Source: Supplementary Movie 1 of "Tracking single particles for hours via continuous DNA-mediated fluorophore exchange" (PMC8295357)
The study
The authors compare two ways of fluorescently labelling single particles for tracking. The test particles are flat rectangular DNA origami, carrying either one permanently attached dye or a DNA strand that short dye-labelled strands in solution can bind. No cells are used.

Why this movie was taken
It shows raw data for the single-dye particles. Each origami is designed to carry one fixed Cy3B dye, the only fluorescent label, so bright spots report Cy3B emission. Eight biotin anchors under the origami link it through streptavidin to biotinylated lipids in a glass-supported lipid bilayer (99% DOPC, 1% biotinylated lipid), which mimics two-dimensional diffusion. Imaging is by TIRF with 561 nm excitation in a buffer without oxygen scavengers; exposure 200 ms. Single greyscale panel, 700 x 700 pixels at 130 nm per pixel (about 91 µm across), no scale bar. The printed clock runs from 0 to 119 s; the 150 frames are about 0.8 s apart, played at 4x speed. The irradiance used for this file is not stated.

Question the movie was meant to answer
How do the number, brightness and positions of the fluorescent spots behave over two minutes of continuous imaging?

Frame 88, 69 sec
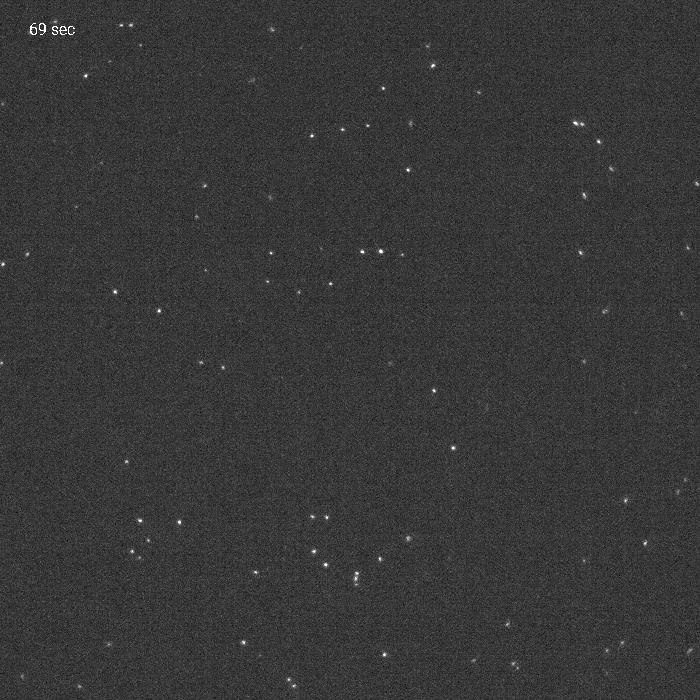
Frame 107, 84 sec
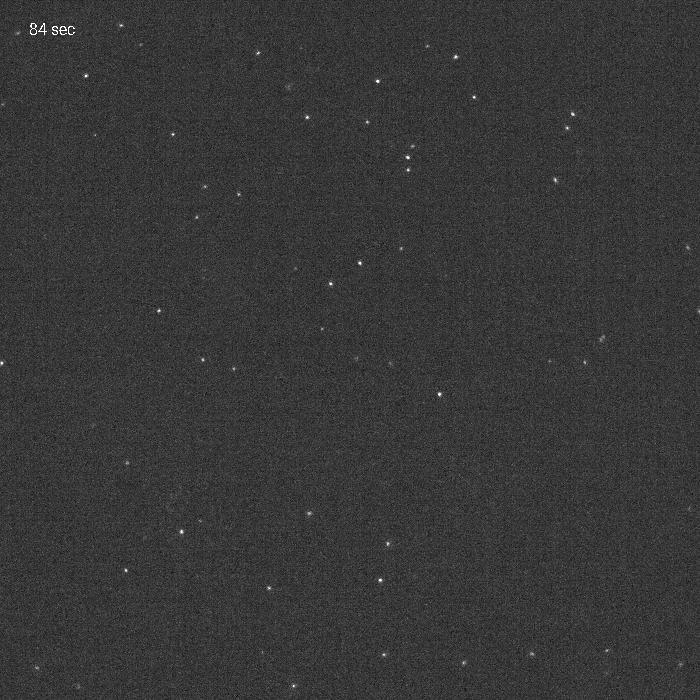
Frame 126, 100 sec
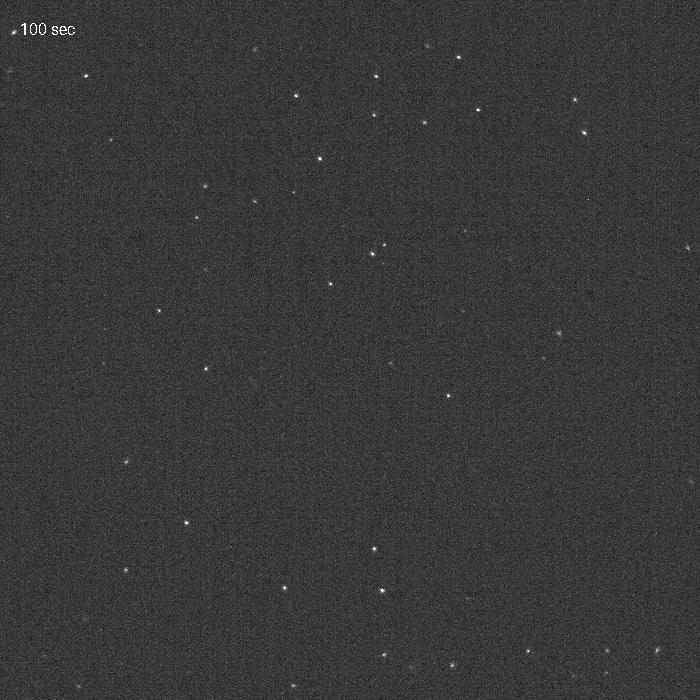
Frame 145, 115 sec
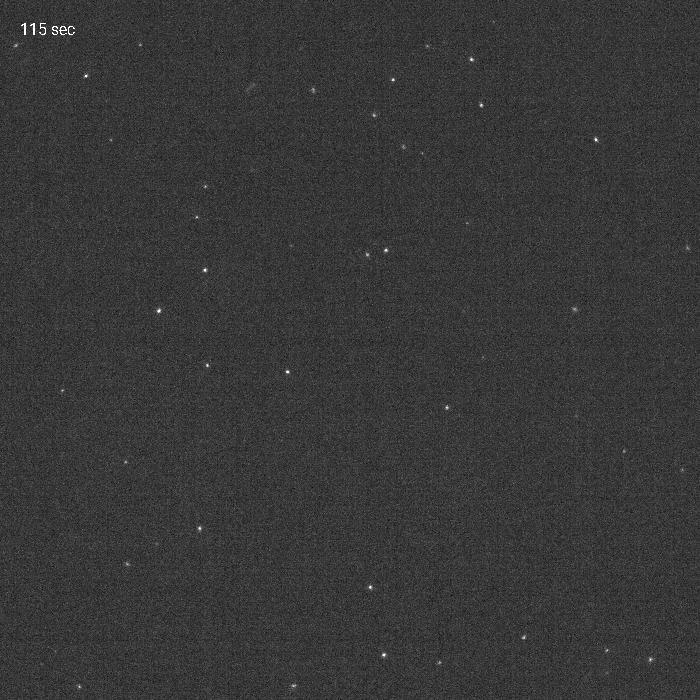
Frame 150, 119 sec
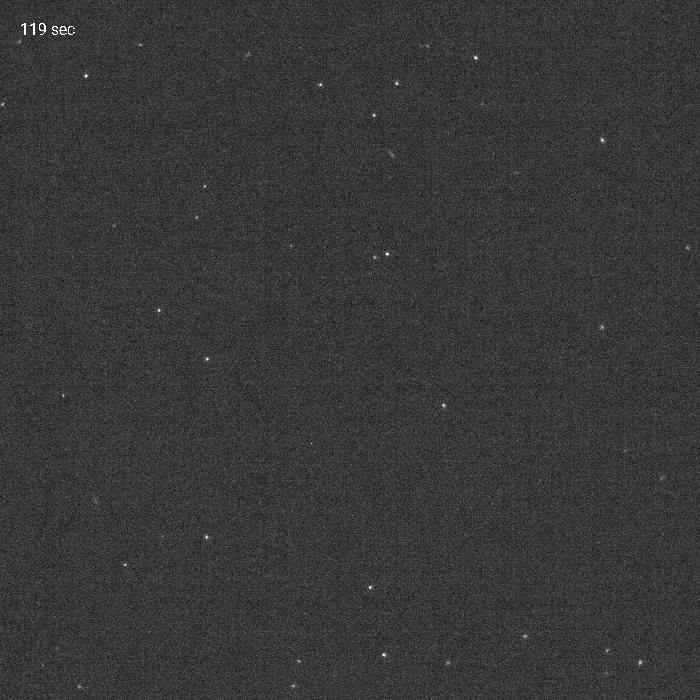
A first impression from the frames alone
A smeared, fast-moving signal may become a compact, slow, long-emitting particle at about 104 s. In the sampled close-ups from about 88 to 101 s, this sparse area holds only a faint, blurred or streaked signal that lies somewhere different in each frame. At about 104 s a compact spot of ordinary brightness appears close to the last smear. It then moves only slightly until it vanishes near 117 s. If both are one raft, it changed mobility during the recording. Each origami carries eight biotin anchors, so it could have gained streptavidin-lipid links or been caught on a defect (inference). Blur lowers peak brightness, so such a change would look like a recovered dye and would be miscounted as a gain. A different particle recovering from a dark state, or a return to focus, remains possible.

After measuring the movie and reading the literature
One fast signal abruptly becomes an ordinary-slow spot
In one place on an artificial membrane, a blurred, fast-wandering fluorescent signal gives way between two frames to a sharp spot less than 1 µm away that moves about 20 times more slowly, which is probably, but not provably, one particle changing how it is held on the membrane.

What cannot be settled comes first. The movie cannot show why mobility changed, no other movie can test it, and one test the first reader proposed, equal total brightness before and after, came out against a simple identity. The event is one of about four independent fast particles.

Each raft should carry one dye and ride on a lipid bilayer. Left of and below the centre, a faint smear wanders through an almost empty area in every frame from 112 to 128. It steps about 2 µm per 0.8 s, an apparent diffusion coefficient of 1.36 µm²/s. Its 2.4 px width is what motion blur in a 200 ms exposure would give at that speed (inference).

At frame 129 a sharp spot is present 0.7 µm from the last smear, and no smear track continues. It diffuses at 0.057 µm²/s until it vanishes after frame 148. A single-change model places the break at 129, with 130-131 nearly as good. That much is seen.

Whether it is one particle is inferred. Only 18 new slow spots appear anywhere in frames 61-150, so chance predicts 0.003-0.02 such coincidences over all linked fast tracks. I give the same emitter 70%. It was probably not trapped on a defect, because it keeps diffusing at the speed of the main population, although it slows somewhat late on. Gaining streptavidin-lipid links would fit; that is untested.

Against it, the smear is 36-43% dimmer than the later spot. Blur, saturation and video compression do not explain this. At the switch itself the jump is 1.40-fold, which 15 of 68 slow tracks also show at some time; a lasting rise of 1.6-fold or more is rare, 0.85% of windows. A dye-bearing fragment binding a dark raft, or a raft tilting its dye away from the surface, remain possible. A second apparent case was a linking error, and the eleven linked fast tracks include fragments of the same particles.

The source paper attributes diffusion spread to anchor number, reports time-invariant motion for the exchangeable-label rafts, and plots diffusion only to about 0.2 µm²/s. Its 5-pixel linking range would largely exclude this fast state (inference). Diffusion set by tether number is known for vesicles, and receptor gathering has been simulated for viruses. What remains new is one apparent switch in a DNA raft: a known kind of behaviour, and a caution when counting recovered dyes.

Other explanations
(1) Different particle: the smear bleached as another dye recovered beside it. For: lasting brightness mismatch; blinking is reported by the paper. Against: chance 0.003-0.02. About 0.25. (2) Same emitter but not a whole raft: a dye-bearing fragment on one lipid binds a dark raft. For: would explain unequal brightness and a high starting D. Against: no direct evidence. About 0.2, inside 'same emitter'. (3) Same raft caught on a membrane defect: about 0.05; the spot keeps moving at 0.057 µm²/s, far above the immobile class (35% of slow tracks below 0.01). Against that dismissal, D falls from about 0.08 to 0.03 between halves of the compact phase, so slower mobility late on is not excluded. (4) Return to focus or landing from solution: about 0.04; smear width fits motion blur. (5) Video artefact: about 0.01.

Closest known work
Nearest opened: PMC8517973 (passages): lipid vesicles on supported bilayers cluster by D according to 1, 2 or >=3 tethers, with additive tether friction. Same principle, compared between particles; left as new is only a single apparent within-track change, for a DNA raft. PMC3828148 (opened, passages): simulated SV40 gathers receptors on a bilayer and slows; time-resolved but simulated, and a virus. PMC13329991 (opened, passages): DNA origami on cell membranes diffuse more slowly with more lipid-anchor handles; same object class, compared between designs, in cells. PMC4704007 (abstract only): lipid dye in a supported bilayer at about 2-3 µm²/s. PMC8295357 (source, read in part): attributes D spread to anchor number and reports constant D.

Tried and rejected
First movie-wide test (smear signal before compact-track starts and after ends) found nothing but also missed the known event, so its null does not count. Two-class linking recovers it. Second 'stick' candidate (f79-88 to f89-96 near (131,551)): linking swap. One 'free' candidate (f61-69 to f70-78 near (290,30)): D only 0.45, steps 4.8 px; not accepted, not examined closely. Slow tracks with a more than 2-fold D ratio between halves: 2 (one becoming immobile, f72-95), neither comparable. My earlier statement that fast tracks are a dim class is withdrawn: several dim 'tracks' are fragments of the same two particles, and another fast track is not dim (ap8 1874). Aperture loss, saturation and JPEG loss as causes of dimness: rejected. Gamma: not tested.

